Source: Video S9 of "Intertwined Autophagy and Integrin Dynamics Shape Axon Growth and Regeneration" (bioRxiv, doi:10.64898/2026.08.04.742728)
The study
The authors culture pieces of dorsal root ganglia from adult mice for three days on laminin, film vesicles in the far ends of the axons and in the growth cones, and compare uninjured axons with axons cut with a needle.

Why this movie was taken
It belongs to a set of four (Videos S9-S12) in which vesicles in growth cones are tracked, before injury or 2 h after the axon is cut, for either LC3 (autophagic vesicles) or β1 integrin. The file does not say which it is; from the order it is probably LC3 in an uninjured growth cone. If so, the grey signal is the red channel of an RFP-EGFP-LC3B reporter, marking both autophagosomes and autolysosomes. The white outline is the region analysed; coloured circles are spots detected by TrackMate and coloured lines their tracks, colours only separating tracks. One frame per second, 0 to 119 s on the printed clock. Spinning disk confocal, 63× objective. The scale bar is unlabelled, probably 10 µm as in the matching figure.

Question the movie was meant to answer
How do the labelled vesicles move within a growth cone, and how far do they travel over two minutes?

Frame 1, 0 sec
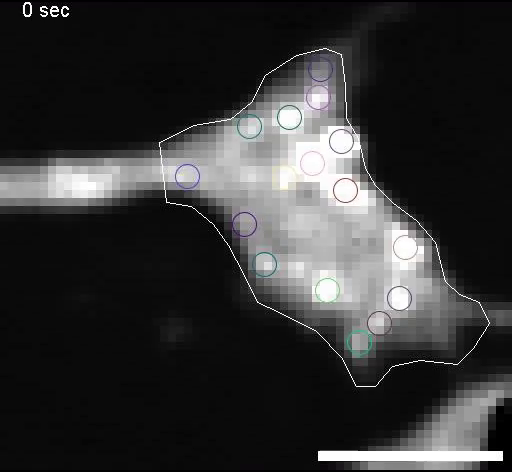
The adult sensory axon ends here in a broad growth cone, where membrane is added, recycled and broken down. If the marker is LC3, as the order of the videos suggests, the spots are autophagosomes and autolysosomes. RFP keeps fluorescing in acid, so this channel cannot separate the two. The haze filling the cone is probably mostly cytosolic LC3 not bound to membrane.

In other neurons, autophagosomes often form in the distal axon, and dynein carries them along microtubules toward the cell body as they fuse with late endosomes and lysosomes. Within a growth cone, microtubules splay or loop and actin fills the margin, so vesicles may shuttle, stall or be pushed about before any enter the shaft. The tracking asks which of these they do, and how far they get in two minutes.

At the start the cone is well stocked: TrackMate marks 16 spots, some barely above the haze. The brightest crowd toward the leading side, away from the shaft, where merged patches may each hold several vesicles. The neck has only a weak spot, while the shaft just behind it holds a bright elongated body, perhaps cargo in transit or at rest. One frame cannot show direction.

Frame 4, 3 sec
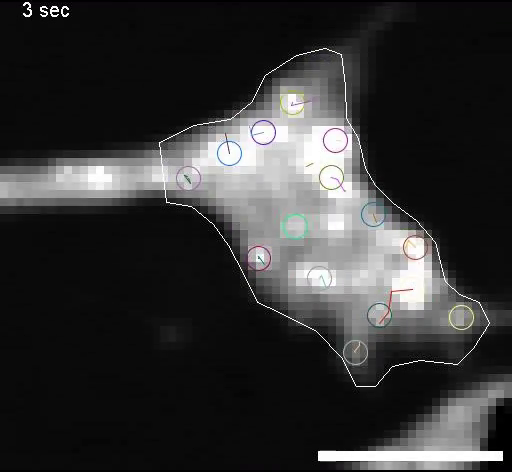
The vesicles are already sorting into mobile and nearly stationary ones, while the cone keeps its shape, so cargo is moving inside a largely still compartment. The crowd near the leading side comes apart: some bright material appears nearer the neck each second, while the rest stays against the margin. If this is the same cargo, it covers about 4 µm in two seconds, near the fast end for dynein. TrackMate does not link the whole path, and vesicles so close together could be confused.

A tracked vesicle low in the cone goes about 1 µm/s but turns sharply toward the leading side, as cargo on splayed microtubules might, although a mistaken link is possible. Those beside the rear margin and in the neck only jitter, perhaps tethered, confined or between runs.

No vesicle clearly leaves for the shaft. The bright body there shifts about 1 µm toward the cone, suggesting slow anterograde movement, though it also changes shape.

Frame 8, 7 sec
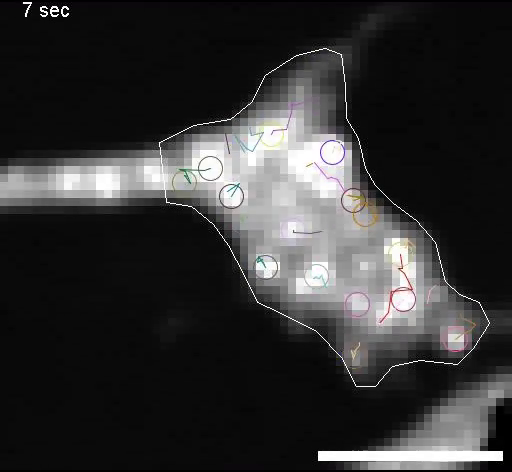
Only some of the vesicles run, and in short bursts. One in the upper cone runs about 2 µm down and toward the neck side between 3 and 6 s, then slows among others. Another in the middle covers about 1.5 µm toward the rear margin and stalls. Stops this soon suggest motors detaching, opposing motors competing, or cargo reaching a microtubule end or dense actin. Those near the rear margin stay within about 1 µm, so confinement outlasts several seconds.

The neck is busier than before. The tracker carries its spot 1.4 µm into the cone in one second, a plausible kinesin speed, but another spot then sits at the old place, so identities may be swapped.

The shaft's bright body now resolves into two, with more signal by the neck. Its earlier shift may therefore have been several vesicles separating rather than one moving slowly. The new signal could be arriving cargo or a vesicle leaving the cone; these frames cannot decide.

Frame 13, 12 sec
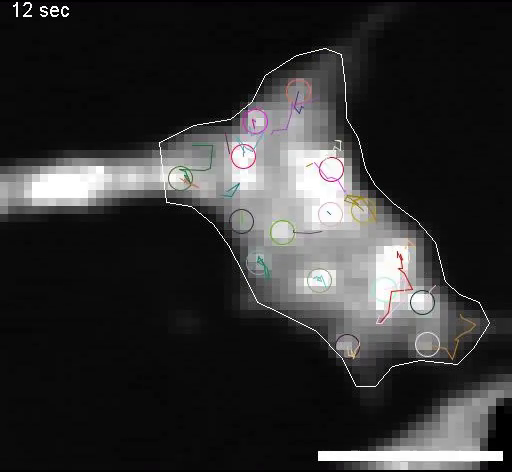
The growth cone now probably gives up some cargo to the axon, though most vesicles stay. In the neck, bright material present until about 9 s fades, while signal in the adjoining shaft gathers and then shifts 2-3 µm away from the cone between 10 and 12 s. That suits dynein-driven retrograde transport at over 1 µm/s. A tracked neck vesicle doubles back toward the shaft before its track ends at 10 s, but its exit is not followed because the analysis stops at the neck. Cargo already in the shaft may contribute, so the slow anterograde shift I suggested at 3 s looks less likely.

Inside the cone, movement remains mostly local. A vesicle at the far lower corner crosses the fixed outline briefly at 9 s, then returns about 1.5 µm inward. The middle and rear-margin vesicles still move within about 1 µm, so their confinement has lasted 12 s, whether by tethering or dense cytoskeleton.

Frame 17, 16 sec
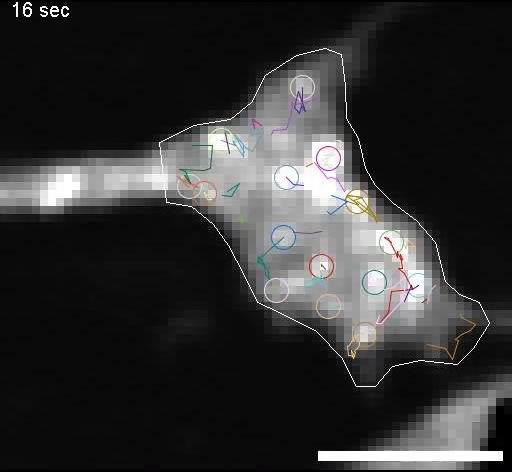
The crowded cargo is loosening into separate vesicles, but little of it travels far. The "vesicle" in the middle, which I called confined, now looks like two: from 13 s its signal divides, and the parts are about 1.3 µm apart by 15 s. Two neighbours leaving an unresolved cluster is the simplest explanation; membrane fission cannot be excluded. The lower patch near the leading margin likewise separates into three spots, and one vesicle in the upper crowd shifts about 1 µm neckward, then remains there.

The vesicle in the upper lobe goes back and forth over about 1 µm with almost no net gain, as opposing motors or confinement could produce. A 1.8 µm jump from the rear margin ends on weak signal and may be a wrong link.

Retrograde export has not continued steadily. The main body in the shaft ends within 0.5 µm of its 12 s position, while signal between it and the neck changes, possibly from traffic in either direction.

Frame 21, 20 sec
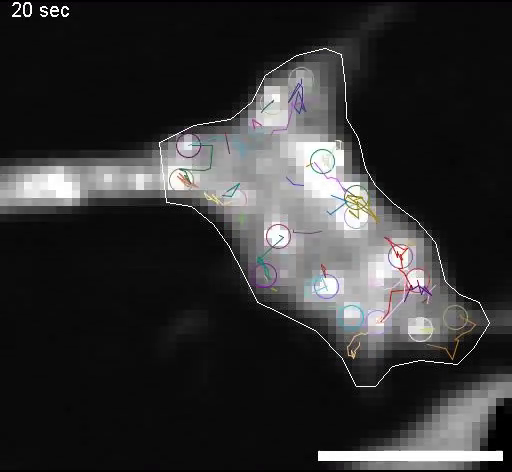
Traffic speeds up at both ends of the cone while its outline holds. Cargo continues to gather at the exit to the axon: a vesicle along the rear margin shifts about 1.7 µm toward the neck, mostly after 18 s. By 20 s two separate spots sit in the shaft just outside the neck, and the main body beyond has lengthened away from the cone. Pulsed retrograde export would fit, but no vesicle is followed across the neck.

Other cargo goes deeper into the cone. Vesicles brighten in the upper lobe from 18 s and at the far lower corner at 19 s; they may have travelled there or risen into focus.

A compact spot beside the leading crowd appears at 19 s, and another lies 2 µm rearward at 20 s. If they are one vesicle, this is a fast motor-driven run. But the tracker makes no link, and a dimmer vesicle occupied almost the same site at 16-17 s. The crowd itself largely stays put.

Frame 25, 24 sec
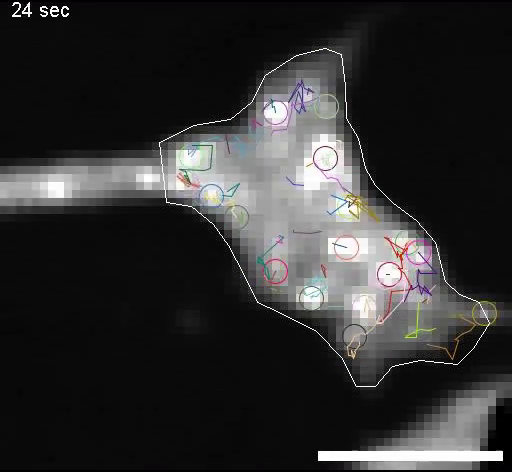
The crowd by the leading margin is now giving up cargo to the cone interior, though most vesicles still go nowhere far. Its lower part thins, while a compact spot appears at 23 s about 2.5 µm deeper in the cone, in previously dim cytoplasm, and stretches toward the leading margin by 24 s. A fast motor-driven run could deliver it, but another spot about 2 µm lower in the cone, bright at 22 s and fading afterward, is an equally near source, and a rise into focus is possible.

Confinement persists elsewhere. A vesicle low in the middle of the cone, probably one of the two that separated at 13-15 s, stays bright within about 0.5 µm from 22 to 24 s. The spot that appeared toward the rear at 20 s dims without a followed path, so it moved on or left focus. A bright vesicle by the leading margin holds still from 23 to 24 s, while its neighbour hops about 1 µm at a time.

Export does not build: one spot lingers just outside the neck, and the shaft's main body shortens again with no cargo seen advancing. Its lengthening at 20 s was therefore weak evidence for a retrograde pulse.

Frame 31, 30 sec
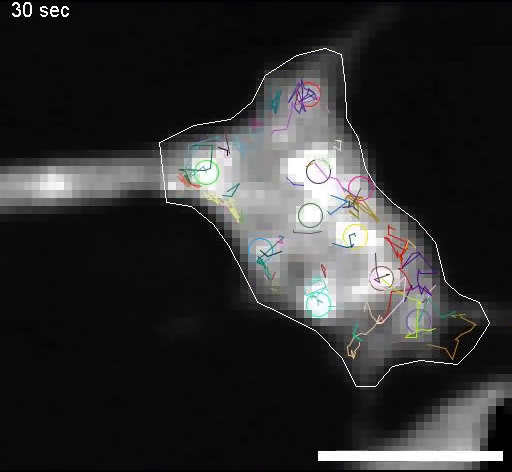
The growth cone keeps shuffling its cargo locally, with even quick runs tending to double back. At the far corner, a vesicle slips past the outline along a faint thin process at 25-26 s, then reappears about 2 µm back inside at 27 s. If it is one vesicle, this fast reversal could mean a motor switch on a microtubule entering the process. An upper-lobe vesicle swings back and forth over about 1.2 µm before fading by 29 s.

By the leading margin, signal flares at 26 s and stretches inward at 27 s. The upper crowd, nearly still until 28 s, spreads over 1 µm neckward by 30 s, when a spot appears about 2 µm deeper, possibly shed from it. The low rear-margin cargo stays within about 1 µm, still confined.

The spot just outside the neck disappears as signal appears at the neck's edge at 27 s, about 1 µm toward the cone. That hints at arriving cargo, so my reading of cargo gathering there for export weakens.

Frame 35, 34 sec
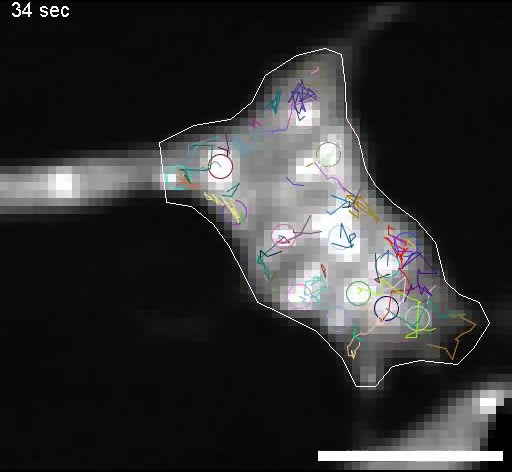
Cargo is redistributed within the cone, mostly in short runs ending among other vesicles. The upper crowd, nearly still until 28 s, spreads along the leading margin at 32 s and thins by 33 s, as a bright patch builds 2-3 µm farther along that margin, over a site occupied at 30 s and dim by 32 s. At over 1 µm/s this suits motor-driven transport, but the tracker does not follow the whole crowd, and residents brightening could contribute.

The vesicle that appeared deep in the cone at 30 s is tracked about 2 µm toward the rear margin by 32 s, then stalls near it. The low rear-margin cargo shifts about 1 µm and stays, still confined.

At the neck edge, a spot seems to step into the shaft at 31 s and return by 34 s. If it is one vesicle, it is shuttling across the boundary, so neither export nor my 27 s hint of arrival is secure. The main shaft body drifts only about 0.6 µm coneward.

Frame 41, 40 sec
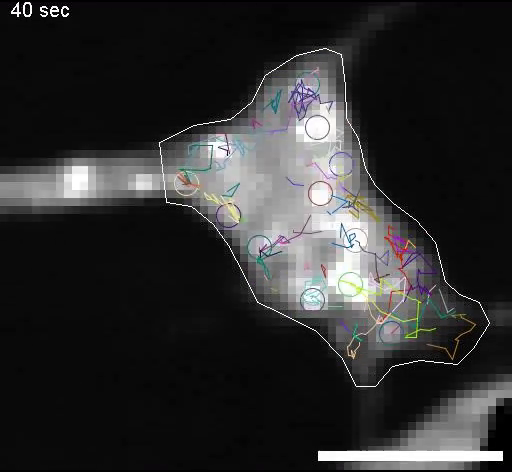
The shaft now shows transport in both directions rather than steady drift. Its main body slips about 1 µm away from the cone between 35 and 37 s, then moves about 1.4 µm toward it by 40 s. In the last second a spot just outside the neck shifts about 0.8 µm the opposite way, so the axon sliding as a whole cannot explain both. Kinesin and dynein probably compete on this cargo; the slight coneward drift at 34 s now looks like part of a back-and-forth cycle.

Within the cone, the lower leading side loses many discrete spots while signal merges deeper. A bright patch there is tracked about 1 µm inward from 37 to 40 s, slow for a free motor run and perhaps slowed by dense cytoskeleton or neighbouring cargo. The vesicle that stalled near the rear margin at 32 s runs another 1.4 µm to that margin between 35 and 37 s, then dims. The low rear-margin cargo shifts under 1 µm, still confined.

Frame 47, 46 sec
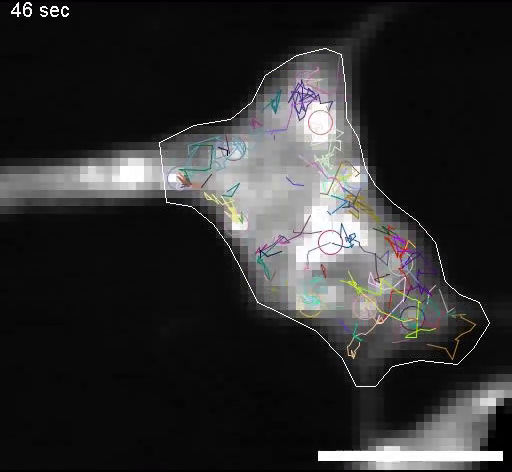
The axon now carries cargo toward the growth cone. The main body in the shaft advances about 3 µm coneward in six seconds, in bursts: roughly 1.5 µm between 41 and 42 s, a pause until 44 s, then another 1 µm, as kinesin-driven runs with stalls would give. It is still outside the neck at 46 s. The net advance makes the oscillation I suggested at 40 s less complete an account.

Inside, cargo gathers in the middle of the cone. Signal separates from the low rear-margin cargo at 43 s and shifts about 1.5 µm deeper, so that "confined" cargo probably included several vesicles; some remains behind. The patch tracked inward before 40 s holds still until 44 s, then shifts, and by 46 s its site is dim while the central patch is larger. The vesicles may have clustered or fused; this channel cannot tell, nor show whether lysosomes are involved. The bright upper-lobe vesicle moves under 1 µm.

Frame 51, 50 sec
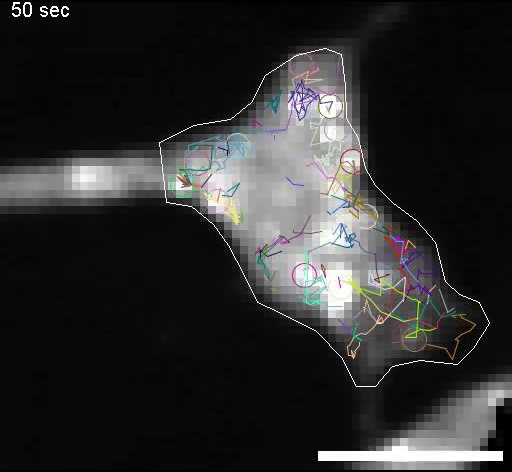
The axon's cargo reverses. The main body in the shaft waits until 47 s, then retreats about 2.3 µm from the cone by 50 s, fastest at about 1.2 µm/s from 48 to 49 s. This suits dynein taking over from kinesin, although unresolved neighbours could swap places. Most of the coneward advance I stressed at 46 s is undone, so back-and-forth transport again fits better than delivery.

The central cluster holds until 47 s, then breaks up within a second as a bright patch appears about 2 µm farther into the lower cone and persists. Part of the cluster probably moved there under motor power, making fusion into one large organelle less likely, but the tracker does not link the two.

Low rear-margin cargo is tracked nearly 3 µm inward between 47 and 49 s, then partly back, so it may no longer be confined. Another rear-margin vesicle moves almost 2 µm toward the neck but does not leave.

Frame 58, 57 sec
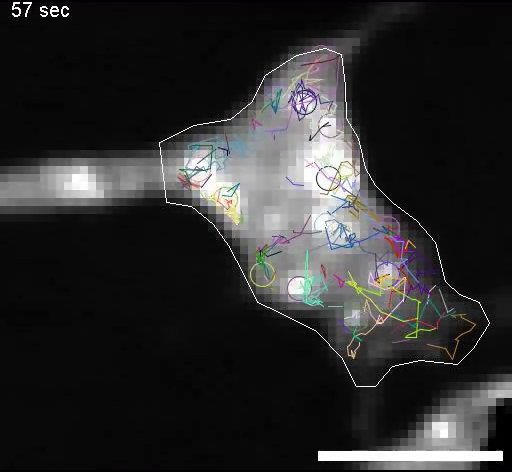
The cone returns cargo from its lower part to the middle and on toward the upper lobe, so much of this traffic undoes itself. The bright patch in the lower cone holds until 52 s. By 54 s its site is dim, while signal has swelled about 2.4 µm away in the middle, where the earlier cluster broke up, so its stay in the lower cone was temporary. Bright signal then extends up the leading side from 55 s and by 57 s joins the upper crowd. Over 1 µm/s fits motor-driven runs, perhaps several vesicles sharing a microtubule bundle, but TrackMate links none of it end to end and the upper crowd also contributes.

A smaller vesicle left in the lower cone moves under 1 µm. The neck brightens just inside its edge by 54 s and stays so, either arriving cargo or cargo held up there.

The shaft's body advances about 1 µm coneward by 52 s, then retreats about 1.5 µm by 57 s at roughly 0.4 µm/s, which again favours back-and-forth transport.

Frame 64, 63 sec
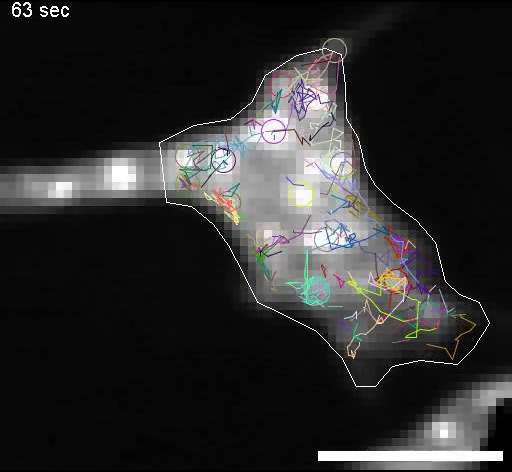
The growth cone may be pushing cargo out through its neck, but export is not secure. The bright material held in the neck divides at 60-61 s. One part is tracked nearly 2 µm into the cone and stays there. The other reaches the neck edge at 61 s and sits just outside at 62 s. At 63 s it is gone from there, and one large bright spot lies about 1.5 µm farther down the shaft, as a dynein-driven run would give. However, a shaft body that had crept coneward since 60 s lay only about 1 µm short of that place at 62 s, so it may have supplied the spot alone or met the neck cargo there. Tracking stops at the outline and cannot decide.

That shaft cargo lengthens at 59 s and by 60 s separates into two bodies about 2 µm apart. The back-and-forth I attributed to one body may therefore include neighbours exchanging places.

The upper crowd builds into the upper lobe until 61 s, then disperses within two seconds. One bright part is tracked nearly 2 µm to that lobe's rear side, and a compact spot appears mid-cone, perhaps shed from the crowd. Such quick dispersal suggests loosely gathered vesicles rather than fused organelles.

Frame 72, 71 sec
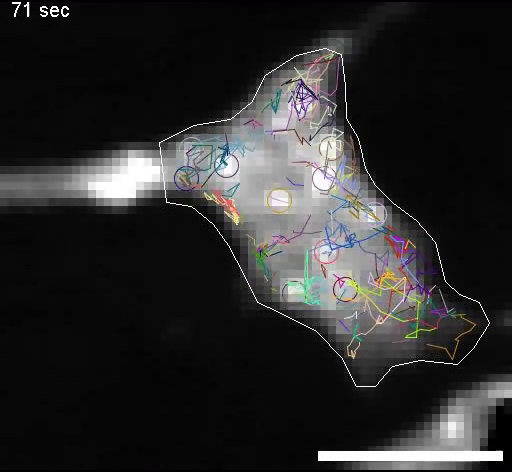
The growth cone now gives better evidence of exporting cargo than it did at 63 s. The bright material on the rear side of the upper lobe stretches toward the neck at 64 s. By 66 s that stretch has dimmed and the neck is full, nearly 4 µm from the lobe, which fits dynein-driven runs of just over 1 µm/s. The cargo collects in the neck until 67 s, straddles its edge at 68 s, and by 70 s the neck has dimmed while one very bright body fills the shaft just outside. The pause suggests the entrance to the axon limits export.

The handover is still not tracked. Two shaft spots present at 68 s also merge into this brightness, so incoming cargo may meet outgoing cargo there. At 71 s the body stretches back to the neck edge, so onward transport is not established.

Elsewhere movement stays local: the patch in the middle of the cone shifts under 1 µm until 68 s, then breaks up and dims. The compact mid-cone spot at 63 s does not persist.

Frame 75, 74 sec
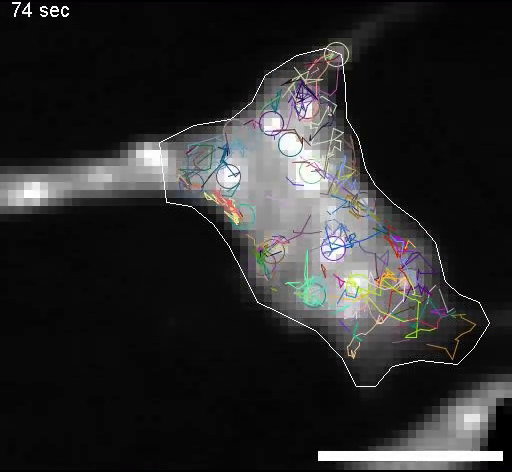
The axon now carries part of the cargo onward from the growth cone's exit, which the 71 s note could not establish. The very bright body outside the neck breaks up by 72 s. Its lower part runs up the shaft, about 1.5 µm in the first second and over 2 µm in the next, then nearly stops by 74 s. About 2 µm/s followed by a stall suits dynein pulling and then pausing or being opposed. A second, smaller spot seems to follow at similar speed from 73 to 74 s, while another vesicle or group stays at the neck edge. The body was therefore several vesicles rather than one fused organelle, but whether the running one came from the cone remains untracked.

In the thin process beyond the upper lobe, a faint spot moves out slightly by 72 s and returns about 1 µm to the tip by 74 s, so the process probably admits cargo briefly. Bright cargo between the middle and upper lobe gathers at 73 s, then resolves into three spots. Lower vesicles move under 1 µm.

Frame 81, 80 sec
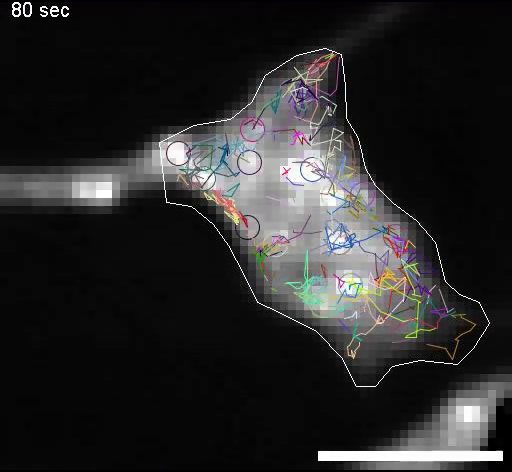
Export stalls: cargo at the growth cone's exit lingers there, and what remains is held just inside. The material at the neck edge brightens at 75 s and stretches down the shaft at 78 s, as if pulled outward. By 79 s it is two spots about 1.5 µm apart, and by 80 s only a tracked spot just inside the neck remains. The outer spot may have been drawn back, with kinesin winning a contest against dynein. But the neck gets no brighter overall as the adjoining shaft dims, so it may instead have run on or left focus. The repeated waiting still suggests a hold-up at the axon's entrance.

The running shaft cargo is lost at 75 s, when a bright body appears nearly 4 µm nearer the cone and then stays within about 0.5 µm. A reversal that fast is possible, but the runner could have left the view as the smaller spot behind it brightened. The onward transport noted at 74 s is therefore not confirmed beyond two seconds.

Inside, the bright spots below the upper lobe regroup over 1-2 µm, while two lower vesicles stay within about 0.7 µm, probably tethered or confined.

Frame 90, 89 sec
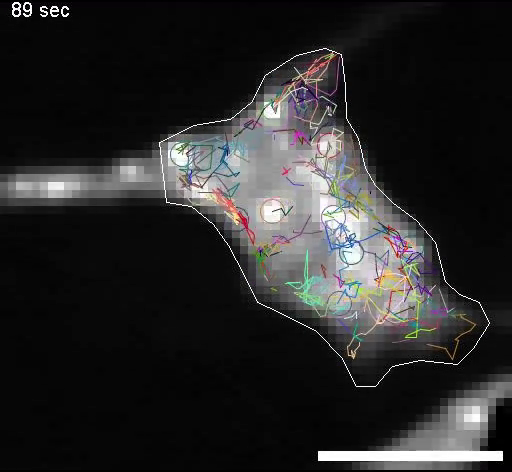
The growth cone keeps its exit vesicle while cargo inside disperses. The neck spot stays within about 0.5 µm for nine seconds, supporting a hold-up at the axon's entrance. At 89 s a small spot sits about 2 µm outside the neck, leaving or arriving.

The crowd below the upper lobe persists to 84 s, then loses its rear part by 86 s, when a compact spot appears about 2 µm deeper in dim cytoplasm. It was probably shed, though it may have risen into focus; it is then tracked about 1 µm rearward by 89 s, slow for a free motor run. Another bright vesicle appears at the upper lobe's rear side at 86 s, shifts under 1 µm and stops.

The two lower vesicles I called tethered probably moved about 1.5 µm toward the middle, mostly after 84 s, so their hold was temporary.

The shaft's body retreats nearly 3 µm by 84 s, reappears at its start by 86 s, then retreats 2 µm: reversals, or neighbours exchanging brightness.

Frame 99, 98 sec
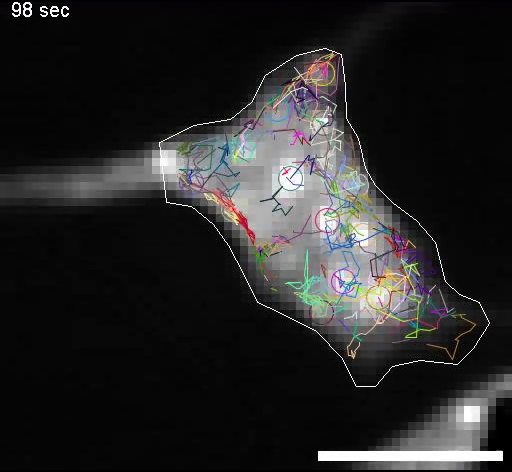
The axon now clears its visible cargo while the growth cone still holds back its exit vesicle. The main body in the shaft retreats about 2.7 µm between 89 and 92 s, reaching the edge of view at roughly 0.9 µm/s, and the shaft is nearly empty by 94 s. This is the clearest sign so far of sustained retrograde, probably dynein-driven, transport, though its origin in the cone is untracked. The small spot outside the neck barely moves, then is gone by 94 s through a fast run or loss of focus.

The neck vesicle stays put until 96 s, again suggesting a hold-up at the axon's entrance; by 98 s bright signal about 1 µm shaftward straddles the boundary, perhaps a new attempt to exit.

Inside, the crowd along the leading side merges around 95-96 s, then separates into discrete spots, so clustering remains reversible. The mid-cone vesicle and one nearer the upper lobe both vanish from their sites by 98 s, leaving one bright spot between them: TrackMate links it to the upper vesicle, but a meeting of both is possible.

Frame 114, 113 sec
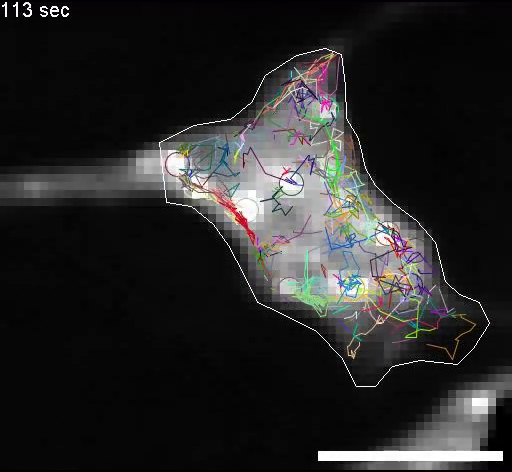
The axon may now supply some cargo to the growth cone, though the exit is busy in both directions. The neck vesicle is back inside by 101 s, then steps about 0.5 µm out at 104-105 s before returning to the edge, so the exit attempt suggested at 98 s fails and so does another. The shaft is nearly empty until a dim body shows at the edge of view at 106 s and advances about 1.3 µm by 107 s, a plausible kinesin speed. At 108 s a bright spot lies about 2 µm outside a crowded neck, with a dimmer one behind. By 109 s the bright one is gone, and the neck brightens and stays brighter. That fits entry, but at over 2 µm/s, and nothing bright was close enough behind it at 107 s. It may instead have darted out of the neck and back, or risen into focus.

By 113 s a bright vesicle sits over 4 µm in from the neck along the rear margin, near heavily used tracks that suggest a shared microtubule route. A dimmer vesicle lay within about 0.5 µm of that site at 107-108 s, so it need not be a new arrival. Another is tracked about 2.5 µm inward to mid-cone from a site near the neck. Neither is followed from the shaft. A bright lower-cone vesicle stays within about 1 µm from 106 to 110 s.

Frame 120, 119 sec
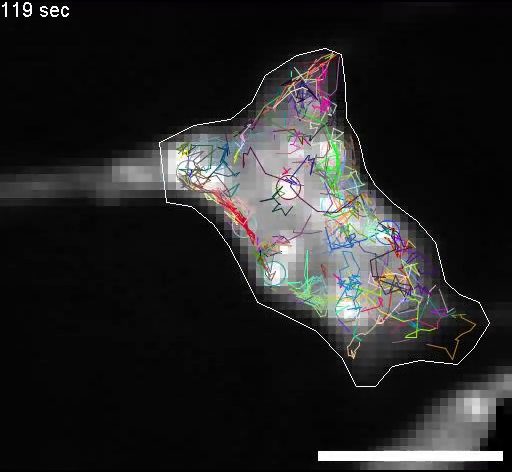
The growth cone ends the two minutes still shuttling cargo, with no clear export. The neck crowd pushes outward again: by 115 s its brightest body straddles the exit, and at 116 s one spot sits about 1 µm outside while other cargo remains within. The outer spot barely moves until 118 s, then dims and lengthens down the shaft. Another hold-up at the axon's entrance fits, and the import suggested at 113 s looks less like steady supply.

Inside, the mid-cone vesicle gives one of the longer tracked runs, about 4 µm toward the leading side, mostly after 115 s, at speeds suiting a motor. A bright spot occupies its old site at 119 s, so a neighbour probably replaced it. Two vesicles brighten lower along the rear margin; one was already there at 115 s, so the vesicle above it was not its source.

Overall, vesicles mostly make reversible 1-4 µm runs between pauses, so activity greatly exceeds net displacement. Broken tracks may underestimate individual journeys.

